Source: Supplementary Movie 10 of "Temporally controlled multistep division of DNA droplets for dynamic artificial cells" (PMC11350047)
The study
The authors build cell-free liquid droplets from Y-shaped DNA nanostructures joined by DNA linkers, and test how chemical reactions acting on the linkers affect the droplets over time. No living cells are present.

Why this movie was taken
It is one of five RNA conditions tested on droplets made of three nanostructures, YA, YB and YC. One linker joins A to B, another joins A to C. The added mixture holds DNA triggers that can cut each linker, microRNA-sequence RNAs that bind and block the triggers, and RNase H (0.25 U/µL), which degrades trigger-bound RNA. Here the RNA-to-trigger ratio is 0.25 for the A-B triggers and 1.25 for the A-C triggers. Green is YA (6-FAM), blue is YB (Alexa 405); red is presumably YC (Cy3). Single panel, spinning-disk confocal fluorescence, 63 °C. The printed clock (read as h:min:s) runs from 00:05:37 to 01:10:55, 61 frames, about 65 s apart. Scale bar 20 µm.

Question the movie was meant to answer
Does the arrangement of the three colours in the droplets change over time under this RNA condition, and if so, when does each colour change?

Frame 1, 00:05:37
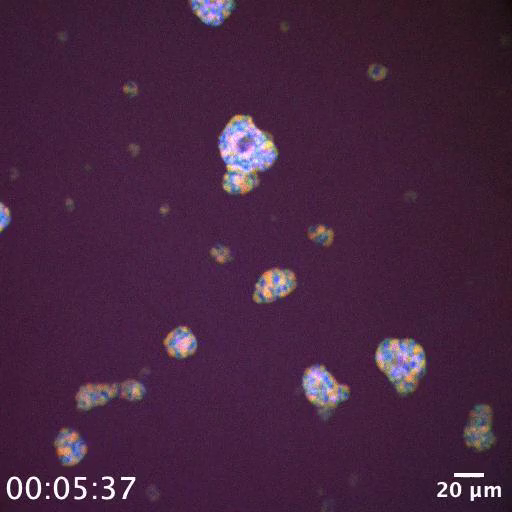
These droplets are liquids made of DNA: Y-shaped nanostructures bind one another through sticky ends that open and re-form at 63 °C, so the network flows. YA, YB and YC presumably have distinct sticky ends and mix only because linkers bridge A to B and A to C. Cutting a linker should let its partners demix. RNA holds each trigger inactive until RNase H degrades the RNA in the RNA-DNA hybrid, so the RNA dose works as a timer. At a ratio of 0.25, most A-B triggers should be free from the start; at 1.25, all A-C triggers should begin blocked. The experiment asks whether YB therefore separates first and YC later.

Demixing is already under way. YB is concentrated in micrometre-scale patches, while YA and YC signals largely overlap in the patches between them, as expected if A-B linkers are being cut while A-C linkers still hold. The mosaic is clearest in the small and medium droplets; the largest retain more mixed interiors, possibly because triggers take longer to penetrate them, and one encloses a DNA-poor cavity. Many outlines are lobed or joined, suggesting droplets that have touched but not relaxed into spheres. The fine patches imply an early stage, before coarsening, although the first five minutes were not filmed.

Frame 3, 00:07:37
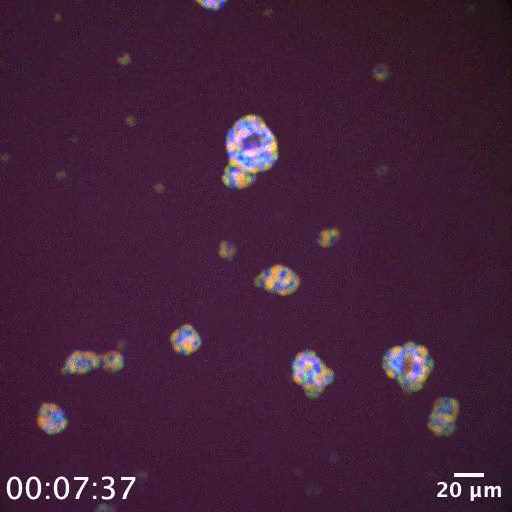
The demixed phases are coarsening inside each droplet. As more A-B linkers are presumably cut, contact between YB-rich and YA/YC-rich liquid becomes costly, so small patches flow together to reduce their shared boundary. In the oval droplet near the centre, a few broad YA/YC patches now surround fewer, more distinct YB patches. The large droplets, whose interiors looked more mixed earlier, are becoming mosaics too, which fits slower trigger entry or slower rearrangement there. YA and YC still mostly overlap, so there is no clear sign of A-C cutting.

Whole droplets also relax under surface tension: the largest loses its side bulge and rounds up, though its smaller neighbour remains attached. A second large droplet shows a DNA-poor cavity within the first minute, and it persists. This may be solution trapped as the network rearranges, or an existing cavity brought into focus as the droplet drifts or turns.

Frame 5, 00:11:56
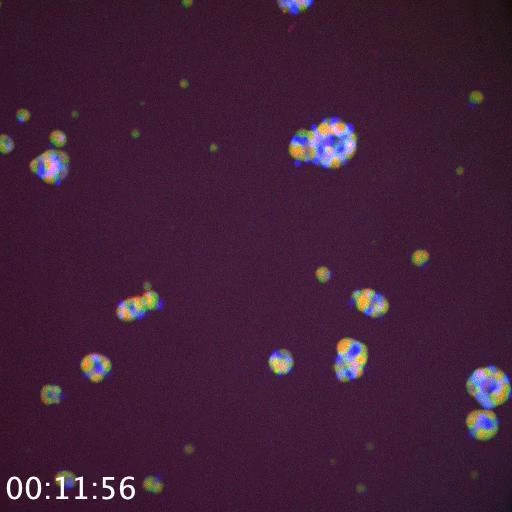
The YB phase is now separating into nearly pure liquid and starting to bud from the droplets, not just coarsening inside them. Most droplets now hold a few broad YA/YC domains against compact YB pockets or bands; the oval droplet, for instance, has YA/YC lobes split by a YB band. YB also bulges from several surfaces, including small beads on the largest droplet. With few A-B linkers left, YB probably has little adhesion to YA/YC, so exposing it to solution costs less than keeping the shared boundary. Thin one-sided fringes could partly reflect drift between colour exposures, but the discrete beads point in various directions.

The largest droplets lag, keeping more domains and paler, mixed areas. Their cavities look smaller, through either YB filling or a changed focal plane. YA and YC still largely coincide, consistent with RNA still blocking most A-C triggers. Touching droplets round up without fully fusing.

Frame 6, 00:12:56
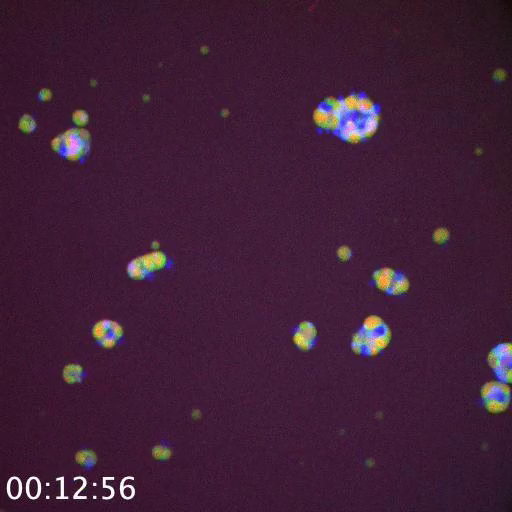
YB liquid keeps draining out of the droplets' interiors and collecting into fewer, larger bodies, while YA/YC domains round up against each other. In the elongated droplet, the YA/YC lobes now form a more continuous row, with YB left mainly as beads at one end and along one flank. A small droplet below the centre, about 16 µm across, changes from a rounded body to two YA/YC lobes with YB at its sides, although rotation could contribute. The larger, medium droplet beside it still holds YB pockets among several YA/YC domains. These shapes fit weak remaining A-B bridging: YA/YC patches fuse with their own kind, and YB is pushed to the surface.

In the largest droplet, YB occupies a broader central pocket, surrounded by more distinct YA/YC domains and outer YB beads. This favours YB gathering in the former cavity, though a focus change remains possible. The oval droplet keeps its YB band, so escape is uneven, probably because trapped YB must first find a route to the surface. YA and YC still show no clear separation.

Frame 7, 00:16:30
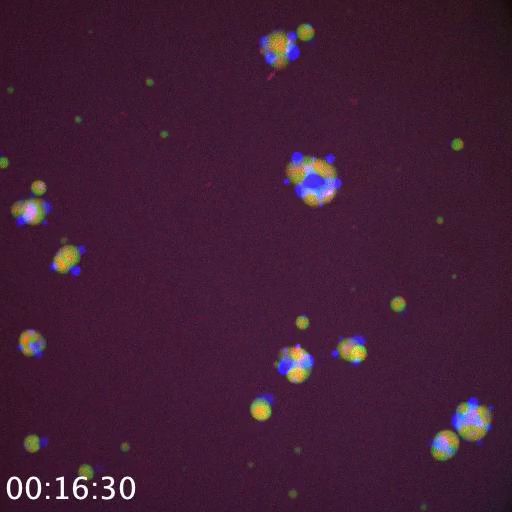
Most YB liquid in the smaller droplets has now reached the surface, leaving the YA/YC liquid free to merge into single bodies. The elongated droplet's row of lobes has become one smooth oval carrying three separate YB beads, and the small two-lobed droplet below the centre is now nearly a sphere with a YB cap. The medium droplet beside it lags, with YA/YC gathering at opposite ends and large YB bodies on both flanks. The oval droplet has largely lost its YB band, its lobes now touching with YB at the rim, so the YB there was delayed rather than permanently trapped. The beads stay attached, suggesting that a few A-B bridges or another weak adhesion remain.

The largest droplet and its neighbour now form one rounder body, suggesting fusion, though rotation could hide the join. Its interior YB has pooled into a uniform central pocket, supporting the idea that YB fills the former cavity. Pale, mixed-looking zones persist there, from incomplete demixing or overlapping domains. YA and YC still mostly coincide; opposite-edge tints in small droplets are more likely drift between exposures than A-C separation.

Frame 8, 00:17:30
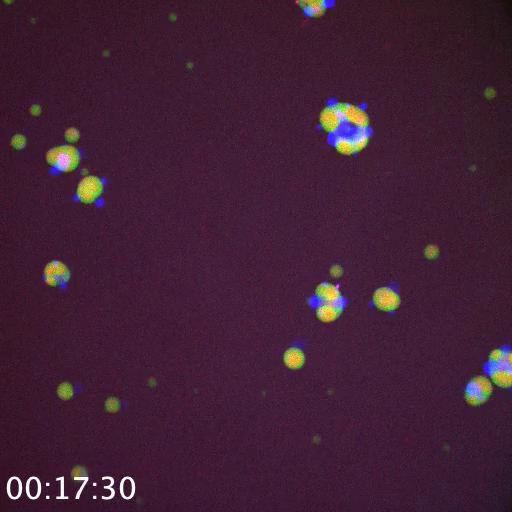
Fusion of YA/YC domains continues wherever YB no longer keeps them apart. The oval droplet's two touching lobes have become one smooth body, with YB reduced to small caps at its rim, and the droplet at upper left has likewise smoothed from lobed to nearly continuous. By contrast, the neighbouring medium droplet keeps two well-rounded YA/YC lobes joined by a paler waist, with YB gathered on both sides. YB there probably still wets the gap, so the lobes cannot yet coalesce.

In the largest droplet, YA/YC domains are linking into longer arcs around the interior. The central pocket remains full of YB: the darker areas inside it lack YA and YC but carry strong YB signal, so the former cavity has stayed filled with YB liquid rather than reopening. A faint YA patch now overlaps the middle of the pocket, probably YA liquid just above or below this optical section, since the whole field shifted and focus may have changed.

The opposite-edge tints in small droplets have mostly faded, supporting colour misregistration rather than A-C separation. YA and YC still overlap, consistent with mostly intact A-C linkers.

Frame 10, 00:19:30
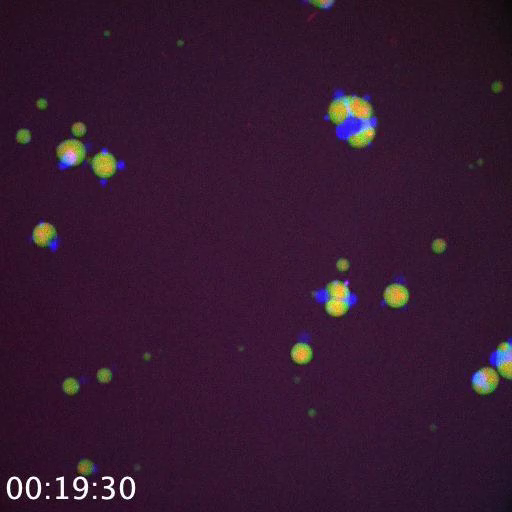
YB is still being expelled as the YA/YC domains pull into spheres, and the largest droplet is now opening up. Its lower YA/YC arc has contracted into a compact lobe, leaving three rounded lobes around a YB body that reaches the solution on one side. As the ring of YA/YC breaks, the YB pocket becomes a uniform, rounded body: the faint YA patch that overlapped its middle has faded. Contracting YA/YC arcs probably leave the pooled YB a way out, although drift in focus could remove the YA overlap as well.

The smaller droplets are nearly finished. The droplet on the left that had a YB notch has closed it and become a near-sphere with a YB bead outside. In the two-lobed droplet, the YA/YC lobes now press together across a thin seam as YB moves to the flanks, so the film between them seems to be draining, but they have not fused. One rounded droplet still shows YB over its body, perhaps a cap above or below focus.

YA and YC remain together, with no clear A-C separation.

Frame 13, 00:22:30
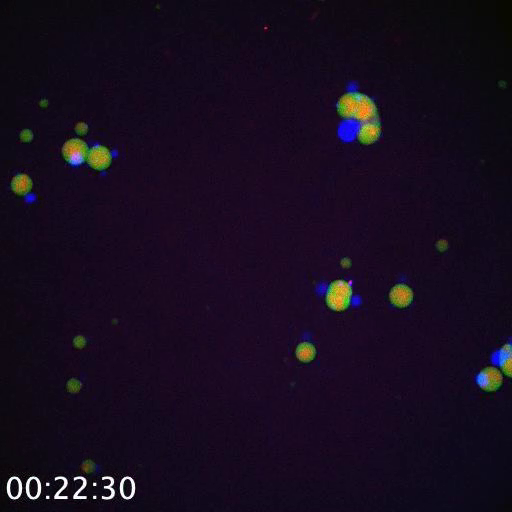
The YA/YC liquid is completing its fusion as the last YB leaves the gaps. In the two-lobed droplet, the waist between the lobes fills in and a single oval forms, with a YB bead on each flank. This supports the idea that a draining YB film had been holding the lobes apart. Once they touch, surface tension rounds them within a few minutes.

The largest droplet is following the same path later: its upper two lobes have merged into a bean-shaped body, joined to the third by a pale bridge. Its YB has rounded into a nearly separate sphere at the side, so the pocket has been expelled rather than kept as a core. On the left, a YB bead now hangs from its droplet by a narrow contact, suggesting weakening adhesion.

YA/YC bodies look slightly YC-richer inside and YA-richer at the rim. The same pattern is faintly visible in small droplets before background brightness abruptly dropped, but the drop exaggerates it, so this is not yet evidence of A-C cutting.

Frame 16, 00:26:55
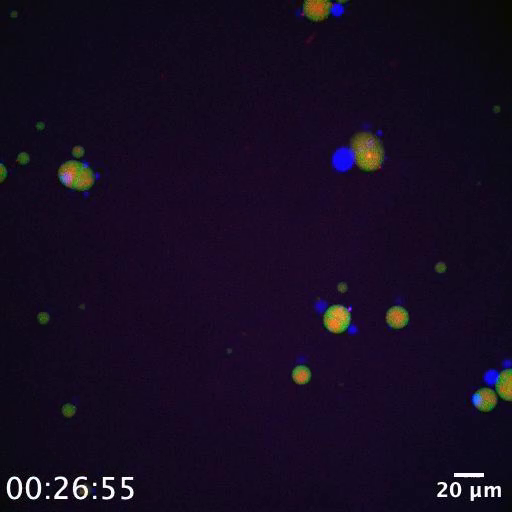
The YA/YC liquid is finishing its consolidation, and even the largest droplet has caught up. Its bean-shaped body and third lobe have flowed through their bridge into one smooth oval. The expelled YB is now a distinct sphere touching its flank by a narrow contact, which fits few remaining A-B bridges. A mottled YB-overlapping patch suggests some YB is still trapped or lies above or below focus.

On the left, two touching YA/YC bodies first flattened against each other, then joined into one oval with YB beads on its outside. Their cohesive networks can still merge, so the delay probably reflected the thin film between them. The YA/YC oval beside the two flanking YB beads has relaxed to a near-sphere.

The YC-richer interiors with YA-richer rims persist in several droplets. This could be an early rearrangement as A-C cutting begins, but a colour-dependent focus offset would look similar. No separate YA and YC domains have formed, so most A-C linkers probably still hold.

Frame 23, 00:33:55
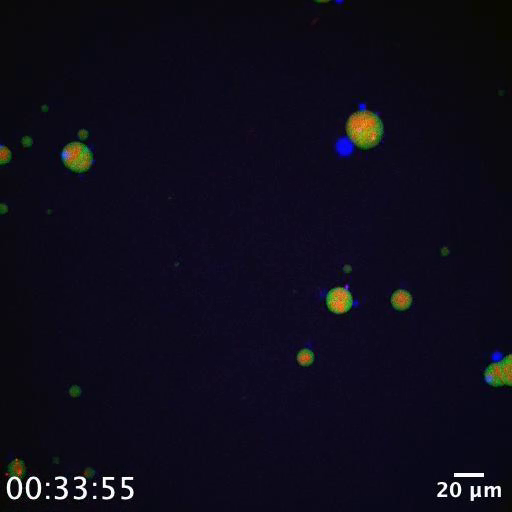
The YA/YC bodies have nearly finished relaxing into spheres, and YA and YC may now be starting to part. The largest droplet and the newly fused one on the left have both rounded up, so their networks still flow freely. Inside the largest, an even YA/YC mixture gives way over the last few minutes to YC-rich patches, with YA-richer liquid along one side; the left droplet is similarly uneven. This lopsided pattern is harder to blame on focus than the earlier centred YC and YA rim. It is probably early A-C cutting, as RNase H frees the blocked triggers, but YC background fluctuates between frames and no clean boundary exists yet.

The expelled YB sphere stays attached but shrinks, and other YB beads become smaller and fainter. YB may be dissolving at 63 °C, or the beads may be leaving the focal plane. At the right edge, two YA/YC bodies have been drawn together and appear to be joining, though they could partly overlap in depth.

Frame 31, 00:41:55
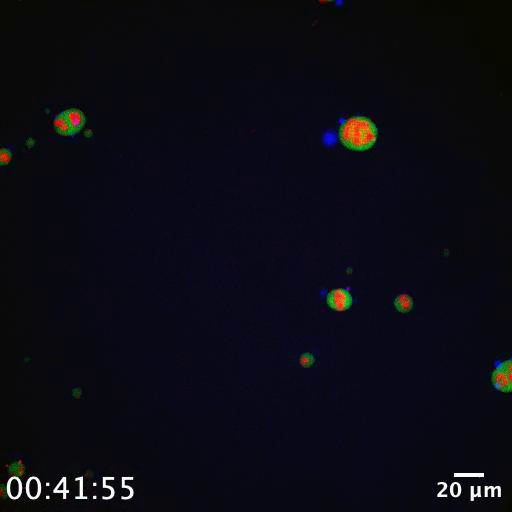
YA and YC are now clearly demixing, half an hour or more after YB began to separate. The order fits the RNA timer: RNase H has probably degraded enough RNA to free the A-C triggers. In the left droplet, a YA-rich seam is visible by 00:36 to 00:37, sharpens over the next two minutes, and now divides two compact YC cores inside a YA shell. It lies near the plane where two bodies fused earlier, so each half may have gathered its own YC. YA bands also cut the largest droplet's YC-rich interior. The earlier YC-rich interiors with YA rims may therefore have been early separation, not only a focus offset.

In the largest droplet YC stays enclosed by YA, perhaps because remaining A-C bridges keep their shared boundary cheap. In smaller droplets YC is already reaching the surface: the medium droplet's core has narrowed into a band spanning YA from edge to edge, and the small one below it carries YC at one side. Size may set how soon YC finds a way out. The left droplet turns as a unit, carrying a YB-overlapping YC core with it.

The large YB sphere shrinks from about 11 to 9 µm and its contact with the droplet is loosening: a narrow gap opens near 00:35, closes partly, and is about 2 µm wide now, though they may touch outside this optical section. Several small droplets shrink or fade, supporting gradual dissolution, though focus may contribute. The pair at the right edge has merged into a rounder body containing separate YC cores.

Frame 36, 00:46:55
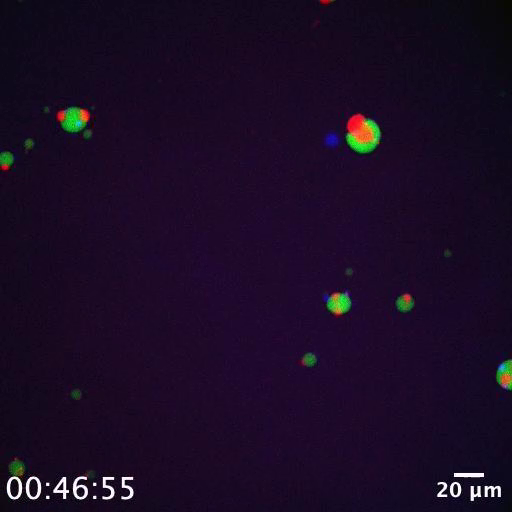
The YC liquid is now breaking out through its YA shell, as YB did earlier. As more A-C linkers are presumably cut, YA-YC adhesion falls until exposing YC to solution costs less than keeping it wrapped. In the largest droplet, YC reaches the surface at one side by about 00:44, bulges out, and becomes a rounded lobe within three minutes, still joined to a core that overlaps YA. The left droplet's two YC cores move to opposite poles and protrude, while the YA between them merges into one body. Several small droplets also now carry YC at one edge. In the medium droplet, the YC band that already crossed YA thins in the middle, leaving YC mostly at the two ends.

The enclosure in the largest droplet was therefore a transient stage, not a stable arrangement. YC remains attached, suggesting residual bridges. The large YB sphere is now about 6 µm from YA. It stays almost still while the YA edge draws back as YC leaves, so the gap widens by YA changing shape rather than by YB swimming away; contact outside the focal plane is possible.

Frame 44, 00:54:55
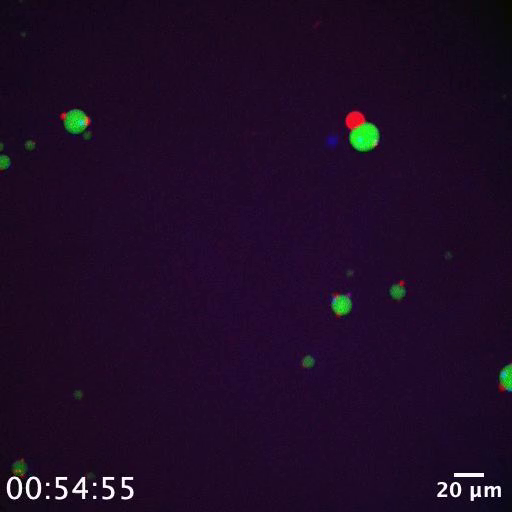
The YC liquid has now almost completely left the YA liquid, so the A-C separation that began near 00:37 is nearly finished. In the largest droplet, the core that overlapped YA disappears between about 00:47 and 00:51, probably by draining into the outer YC lobe, though rotation of a lobe lying above or below YA could add to this. YA is briefly left with a dented, bean-like outline, then surface tension rounds it over the next four minutes, and the contact with YC narrows. This sequence fits continued A-C linker cutting, which leaves too few bridges to pay for a wide shared boundary. The medium droplet's YC band likewise gives way to small surface beads.

The freed YC does not keep growing: the large YC sphere shrinks slightly and beads on other droplets become smaller, as YB's did. YC is probably dissolving at 63 °C, though focus may contribute. YB also keeps fading, while small YB-overlapping patches persist on some YA bodies.

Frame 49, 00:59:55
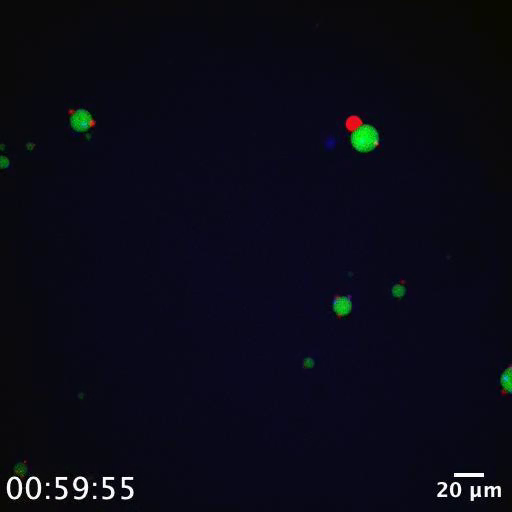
YC finishes leaving the YA liquid, and the separated phases now mostly just shrink. On the left droplet, the YC bead that overlapped the YA edge moves outward until it sits mainly outside, while the opposite bead shrinks to a small point of contact. This fits further loss of A-C bridges, although rotation could contribute. The largest droplet keeps its two-sphere form, with YC still touching YA, so a weak adhesion remains.

The large YC sphere shrinks from about 12 to 10 µm across, and its YA partner narrows too, from about 18 to 17 µm. The smallest YA droplets shrink or nearly vanish. Because even the largest YA body does not grow, material is probably dissolving into solution rather than passing from small droplets to large ones. In related work, Y-motifs with 8-nucleotide sticky ends condense at about 63 °C [PMC10044877], so droplets at this temperature may sit close to dissolving. Background brightness also fell, which exaggerates the fading and perhaps some of the shrinkage. The detached YB sphere stays beside the pair, dim, and YB-overlapping patches persist on some YA bodies.

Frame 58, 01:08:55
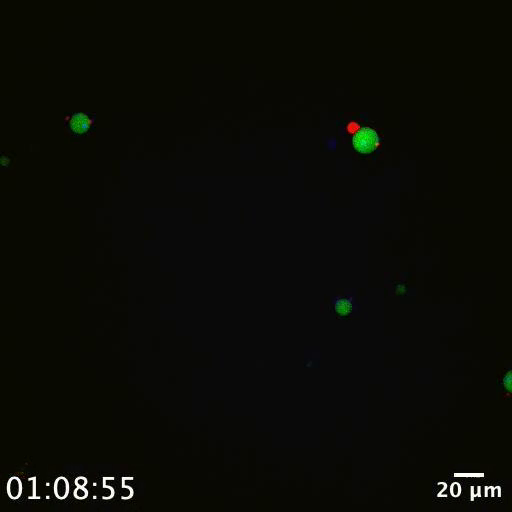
The three-way separation is complete and no new rearrangement appears; the separated liquids are now mainly dissolving. The large YC sphere shrinks steadily from about 10 to 8 µm across, in bright and dim frames alike, so background flicker cannot explain it. Its YA partner narrows only from about 17 to 16 µm. Size alone may not explain this difference, because the medium YA droplet, which began at about 11 to 12 µm, close to the YC sphere's size, loses roughly 1.5 µm against about 2.5 µm for YC. The YC network may therefore be somewhat less stable at 63 °C than the YA network. Sticky-end length and sequence both shift the condensation temperature of such Y-motifs in other work [PMC10044877], but the margin here is small and YA diameters waver with brightness.

The smallest YA droplets fade or nearly vanish while the largest still does not grow, again favouring dissolution over transfer between droplets. The medium droplet's YC beads are no longer clearly visible, but they flickered with brightness, so their complete loss is uncertain.

YC still touches YA, so weak adhesion persists. YB remains as a dim, expelled sphere and as small patches on YA that may never have been fully expelled.

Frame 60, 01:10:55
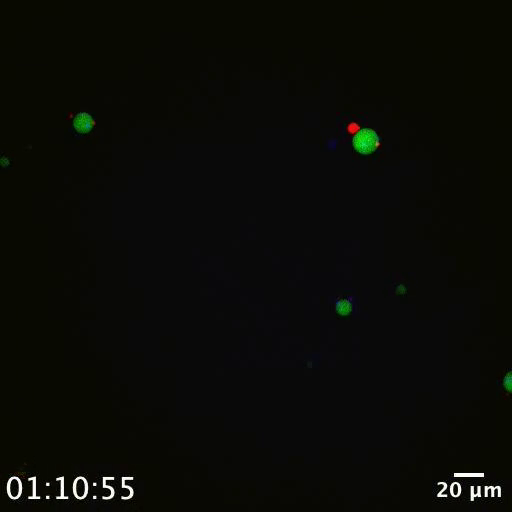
The separated liquids hold their arrangement to the end, with no new rearrangement. YC still touches the largest YA body, YB remains a dim detached sphere nearby, and YB-overlapping patches persist on some YA bodies. Any shrinkage over these two minutes is too small to distinguish from frame-to-frame variation. The faintest YA droplet brightens and then dims again, so I earlier leaned too heavily on such fading as evidence of dissolution; the YC sphere's long, steady shrinkage is the stronger evidence.

Overall, YB was already separating at the first frame and was largely expelled by about 27 minutes. YC overlap with YA began to weaken at about 33 minutes, clear YC domains appeared near 37, and YC was mostly out by about 51. That order fits RNA delaying A-C cutting until RNase H releases the triggers. This movie alone could not exclude an inherently slower A-C reaction. However, companion movies of the same three-part system under other RNA conditions show the reverse order: in one, YC leaves within nine minutes and YB starts to separate only at about 30. A-C cutting is therefore not inherently slow, and the order depends on the RNA mixture.

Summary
These droplets are DNA liquids. Y-shaped nanostructures join through sticky ends that keep reopening at 63 °C, so the network flows, and linkers hold YA, YB and YC together. Cutting linkers should let the partners demix. By 5:37 YB already formed micrometre-scale patches among mixed YA/YC. The patches coarsened, and from about 12 min YB beaded at droplet surfaces. In the largest droplet, YB also filled the central cavity before being expelled sideways. By 27 min most YB sat outside in attached beads, and the YA/YC domains had fused into smooth bodies under surface tension; the largest droplets finished last. YA and YC stayed together until their overlap began to weaken near 33 min. A YA-rich seam formed by 36 to 37 min, and YC cores lay inside YA in the bigger droplets at 42 min. YC reached the surface from about 41 min in smaller droplets and 43 to 44 min in the largest, and had mostly left by 51 min. Afterwards the separated bodies mainly shrank, probably by dissolving, with some YC still touching YA. The timing fits RNase H releasing blocked A-C triggers late, though linker cutting and RNA degradation were not seen directly.

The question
Yes, the arrangement changes in two ordered steps. YB separates first: it is already patchy at 5:37, beads outward by 11:56 and is largely expelled by 26:55, when YA and YC still share the same bodies. YC follows: weakening overlap from about 33 min, clear separation from about 37 min, protruding lobes at 46:55 and mostly complete exit by about 51 min. YA remains as the central body. The movie answers the order and the YC timing clearly. It answers YB's start only partly, because that preceded filming. Alone it cannot show that RNA sets the delay. Companion movies under other RNA conditions support that: in Supplementary Movie 6 the order is reversed, with YC leaving within nine minutes and YB starting to separate only at about 30, so A-C cutting is not inherently slower.

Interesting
1. In the larger droplets YC passes through a stage enclosed by YA before emerging, whereas in smaller ones it reaches the surface sooner, as a band or at one side. YB mainly leaves through surface beads. Interfacial tensions may shift as A-C bridges fall. The stage is clear in the larger droplets; its cause, and why size matters, are guesses. Test by fixing different fractions of intact A-C linkers and measuring contact angles in 3D.

2. Freed YB and YC shrink. The large YB sphere goes from about 15 µm at 27 min to about 9 µm at 42 min, then mainly dims. The large YC sphere goes from about 13.5 µm at 51 min to 7 µm at the end, faster than YA bodies of similar or larger size. Their networks may be less stable at 63 °C, which is about where related Y-motifs with 8-nucleotide sticky ends condense [PMC10044877]. Shrinkage is fairly certain for YC, less so for YB because of focus and bleaching; the cause is uncertain. Test size-matched single-type droplets across temperatures and light doses.

3. YB-overlapping patches persist on YA to the end. They could be trapped YB, surface caps or uncut A-B bridges. Persistence is fairly certain, location is not. Test with z-stacks, photobleaching recovery and extra A-B trigger.

